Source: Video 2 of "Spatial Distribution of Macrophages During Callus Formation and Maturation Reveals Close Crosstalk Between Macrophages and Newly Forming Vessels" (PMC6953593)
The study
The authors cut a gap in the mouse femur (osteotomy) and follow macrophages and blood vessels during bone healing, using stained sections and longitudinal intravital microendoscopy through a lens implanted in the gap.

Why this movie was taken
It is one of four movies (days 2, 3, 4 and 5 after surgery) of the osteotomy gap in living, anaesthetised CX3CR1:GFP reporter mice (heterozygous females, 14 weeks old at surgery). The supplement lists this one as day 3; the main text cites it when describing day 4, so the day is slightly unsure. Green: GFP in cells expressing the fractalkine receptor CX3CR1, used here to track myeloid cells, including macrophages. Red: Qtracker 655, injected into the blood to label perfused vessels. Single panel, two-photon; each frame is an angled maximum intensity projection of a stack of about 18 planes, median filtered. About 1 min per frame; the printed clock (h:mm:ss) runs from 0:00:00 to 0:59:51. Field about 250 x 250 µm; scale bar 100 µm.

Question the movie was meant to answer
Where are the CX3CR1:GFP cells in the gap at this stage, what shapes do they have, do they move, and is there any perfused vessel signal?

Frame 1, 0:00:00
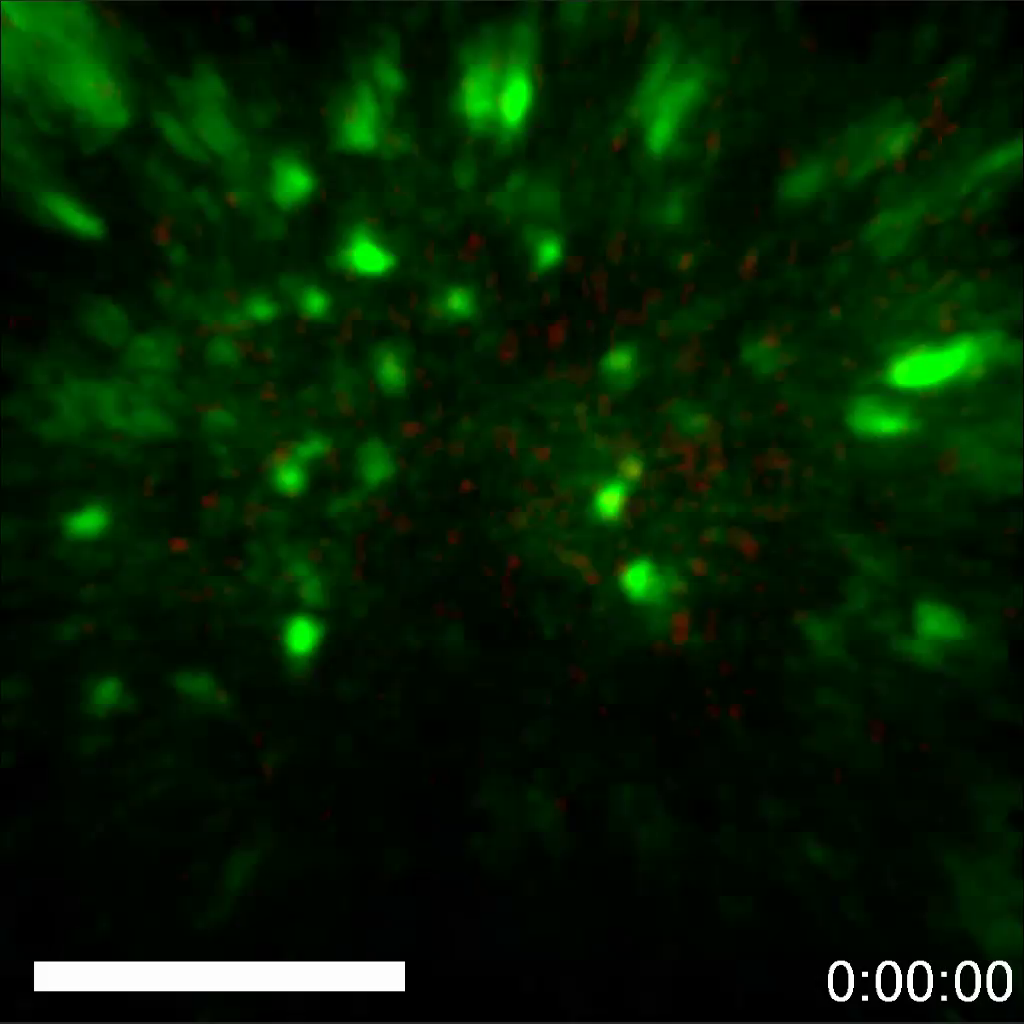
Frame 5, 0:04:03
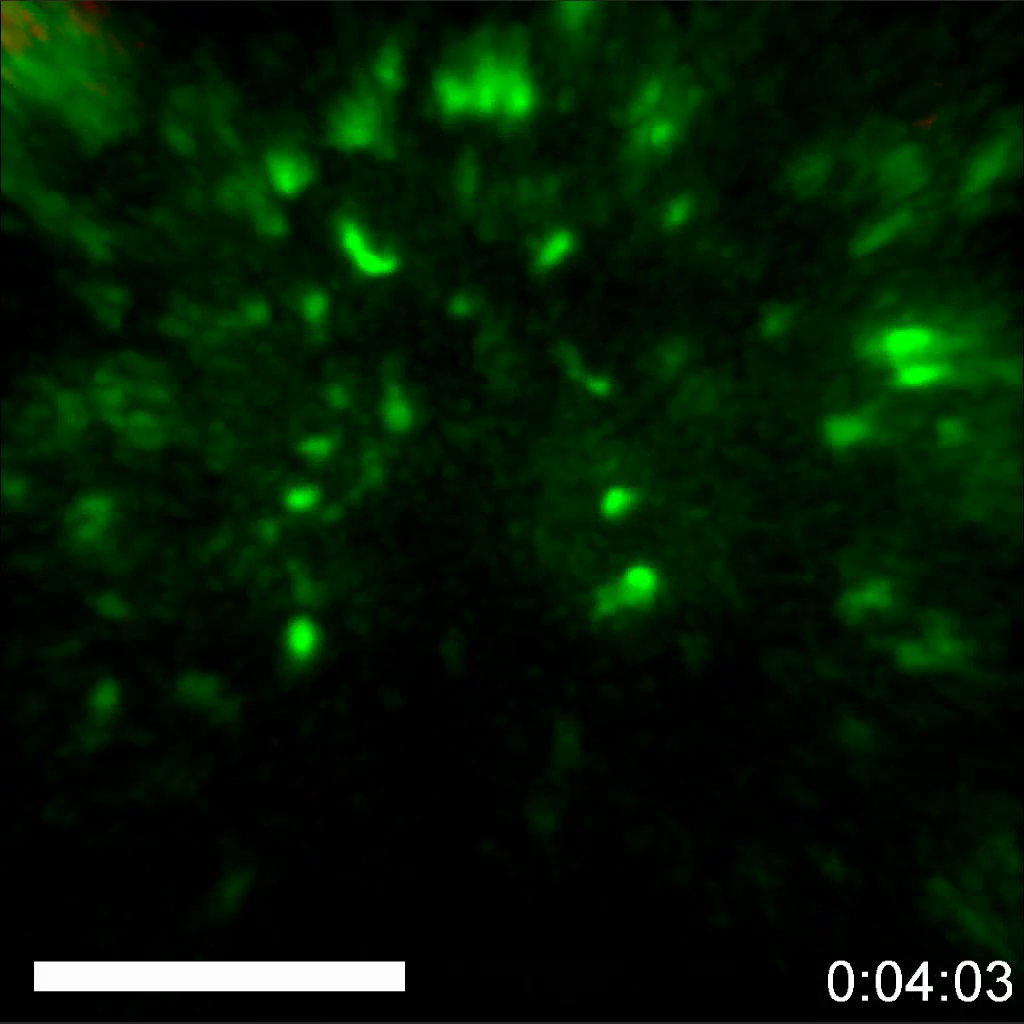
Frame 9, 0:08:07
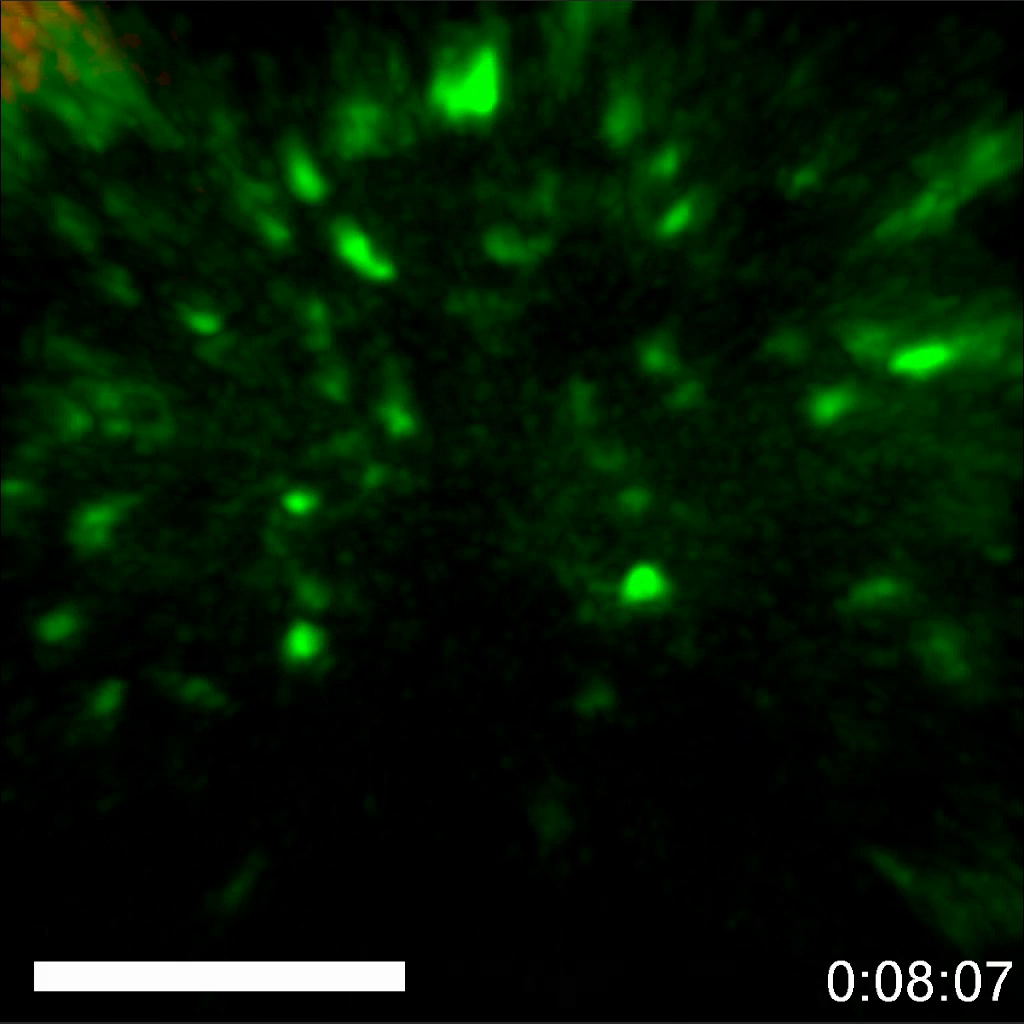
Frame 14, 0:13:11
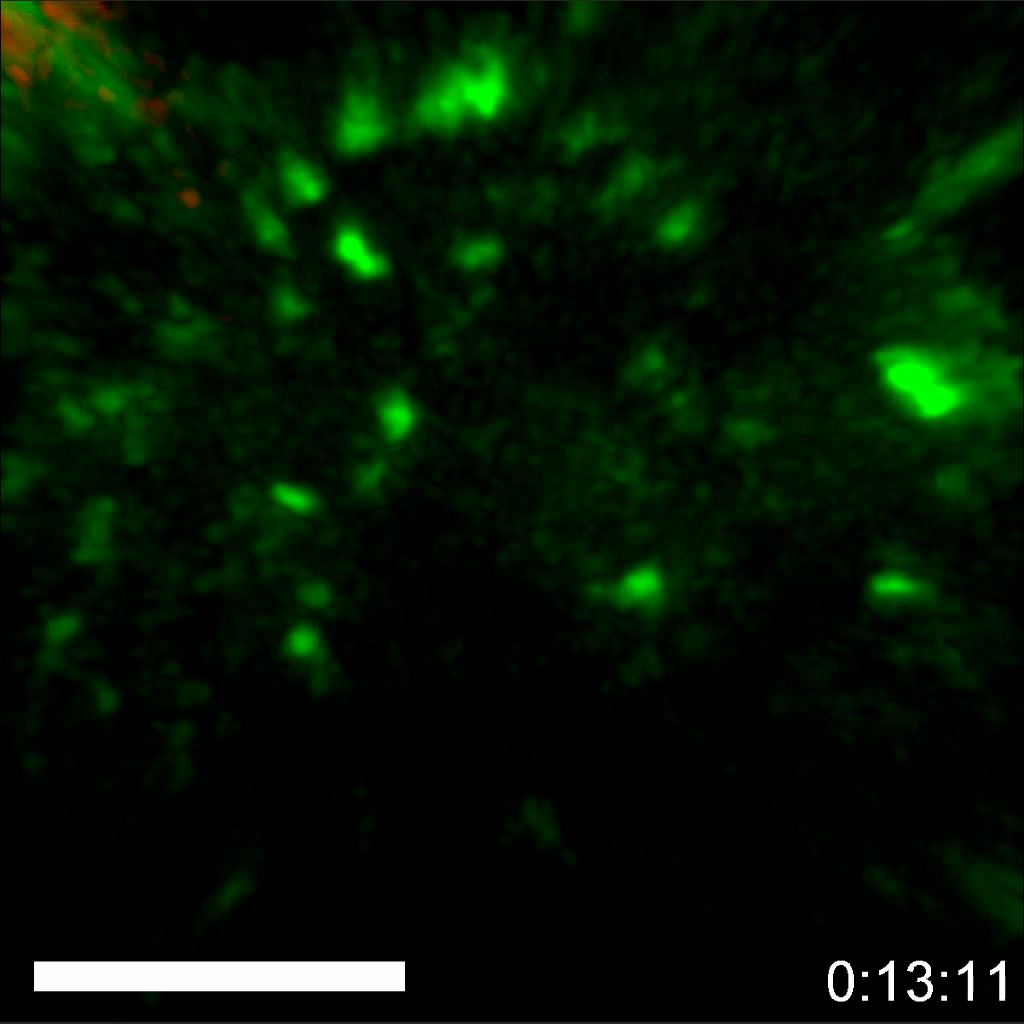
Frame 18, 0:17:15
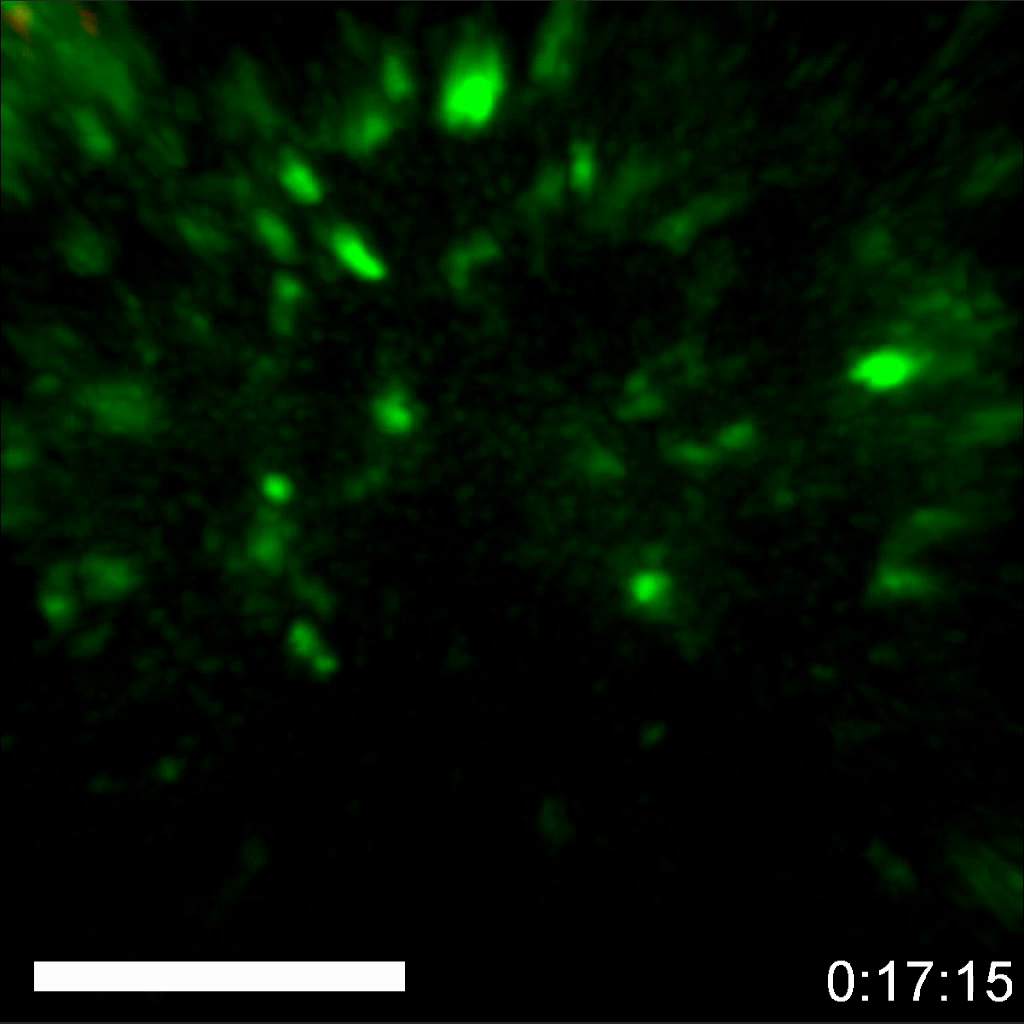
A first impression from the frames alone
A wave-like rise and fall of Qtracker-channel signal at one edge, without a vessel outline. Seen: signal appears at about two minutes, is strongest at frame 11, dwindles by frame 18 and is gone by about frame 19, while GFP there persists. Inference: simple bleaching or clearance from a steadily perfused vessel would give a fall only; a rise then fall better fits a delayed bolus, leakage followed by washout, a tracer-laden cell passing, or a vessel just beyond the edge moving slightly in and out of view. It is the only sizeable hint of blood supply in the movie, so its origin affects the answer to the perfusion question.

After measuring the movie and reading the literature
Blood tracer appears then fades at gap edge
At one corner of one movie of an early bone-fracture gap, a blood tracer signal built up over about eight minutes and vanished over the next eight while the nearby green cells stayed, and a few vessel segments in the next movie also filled late and then faded.

What cannot be tested comes first. Only projections are deposited, so movement along the depth axis cannot be excluded; the injection time is not given; and no vessel is visible at the corner. The cause therefore stays inferred.

The observation holds. In one corner of this one movie, red climbs from about 2 to 55 grey levels between frames 1 and 11 and is at baseline by frame 20, while green there declines only slightly. Red elsewhere simply falls, and the other three corners show no rise. All 19 late-rising blocks, of 29 bright ones, form one group. The rise is stepped, with peaks at frames 3, 6 and 11.

The next movie is the useful comparison because its vessels have outlines. Its total tracer falls after frame 3, yet 59 of 474 bright blocks rise late, in seven groups. Three of the seven are vessel segments by eye: a blind-looking column that lengthens by about 54 um in 14 minutes and then fades, a thin branch and a short capillary. Groups peak between frames 6 and 15, and green neither shifts nor changes sharpness, so one common movement does not explain them. The other 415 blocks do not rise late; the fourth movie has only 15 of 916; day 2 has no tracer. The block test is not specific by itself, because moving green cells also pass it.

Red disappears in all three movies that have it, within 20 to 40 minutes. The fall at the corner thus needs no local cause; clearance, bleaching and the display floor were not separated.

My reading, at about 55%, is tracer reaching a poorly perfused new vessel at or beyond the edge late or in pulses. Against it: no outline, a fall faster than in Video_3, near-simultaneous peaks at all distances, and a slow change in green haze and sharpness in this movie. Axial movement, at about 27%, remains the main rival. Dim specks trailing inward allow some leak.

The paper says perfused vessels follow the myeloid cells but does not describe this time course; Figure 5H uses only frame 1, before the signal appears. Stagnant blind-ended lumens and variable flow are known in healing calvarium (PMC11150404), and spontaneous leak in wounded cornea (PMC6045577). What is left as new is one short-lived tracer event in a femoral gap. Raw stacks, the injection time and an endothelial reporter would settle it.

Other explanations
Axial or slow tissue motion moving an out-of-view vessel in and out, about 27%. For: spiky course, simultaneous peak at all distances; green haze falls and relative green sharpness drifts upward through f1-f20 in this movie (0.12 to 0.20 in the corner quadrant), so a slow optical or focus change is possible. Against: no transient in sharpness at f11; lateral shift at most about 5 px; red and green changes uncorrelated (r = -0.10; -0.23).
Leakage then washout as the main cause, about 12%. For: trailing specks; Qdots entering parenchyma are reported with this lens (PMC5735140). Against: no clear travelling front; the half-rise is only a few frames later farther out, which a threshold or blur also gives.
Tracer-laden cell, about 3%. Against: about 1,100 um2 cut by the edge, no translating object.
Detector, display, autofluorescence or bleed-through, about 3%. Against: rest of red only falls; green steady while red rises about 30-fold; day-2 movie empty (its scaling may differ). The display floor does sharpen onset and loss.
Simple bleaching or clearance of a steady vessel: rejected, gives no rise.

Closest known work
Nearest: PMC11150404 (opened in passages). Calvarial healing; day-7 sprouts have blind-ending lumens with stationary blood, and flow varies with time and between vessels. Same: poorly perfused, variable new vessels in bone repair. Left as new: only that a tracer signal in the femoral gap a few days after surgery rises and falls within about 17 min (one event).
PMC6045577 (opened in passages): cornea; tracer reaches sprout tips, and some vessels leak spontaneously. No rise then fall.
PMC5735140 (opened in passages): same lens method; some Qdots enter parenchyma; vessels appear or disappear within 36 h. Intact marrow, slower.
PMC9678361 (opened in passages): cranial defect; no tracer kinetics in those passages.
PMC6953593: the source.

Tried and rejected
Whole-channel change (rest of red only falls). Green bleed-through. Lateral drift. Travelling front: diagonal bands peak at f11, except a very dim one beyond 175 px at f14. Shared bolus as sole cause: Video_3 and Video_4 totals peak at f3 and f1, though upper corners of Video_4 have a second hump at about f11-14.
Corrected in my first draft: a region I called a left capillary in Video_3 (ROI labelled lower capillary in a check, peak f12, starts at 0.32) is a diffuse patch in a check, not a vessel; it is no longer used as vessel evidence.
Weak test: the late-rise block criterion is passed by much of the green channel.
Against a stable optical path: median green falls 23 to 7 by f20 here and 48 to 19 in Video_4, but not in Video_3. A monotonic loss cannot make the rise but may hasten the fall.
Not run: arrival and clearance fit, because of the display floor and unknown injection time.

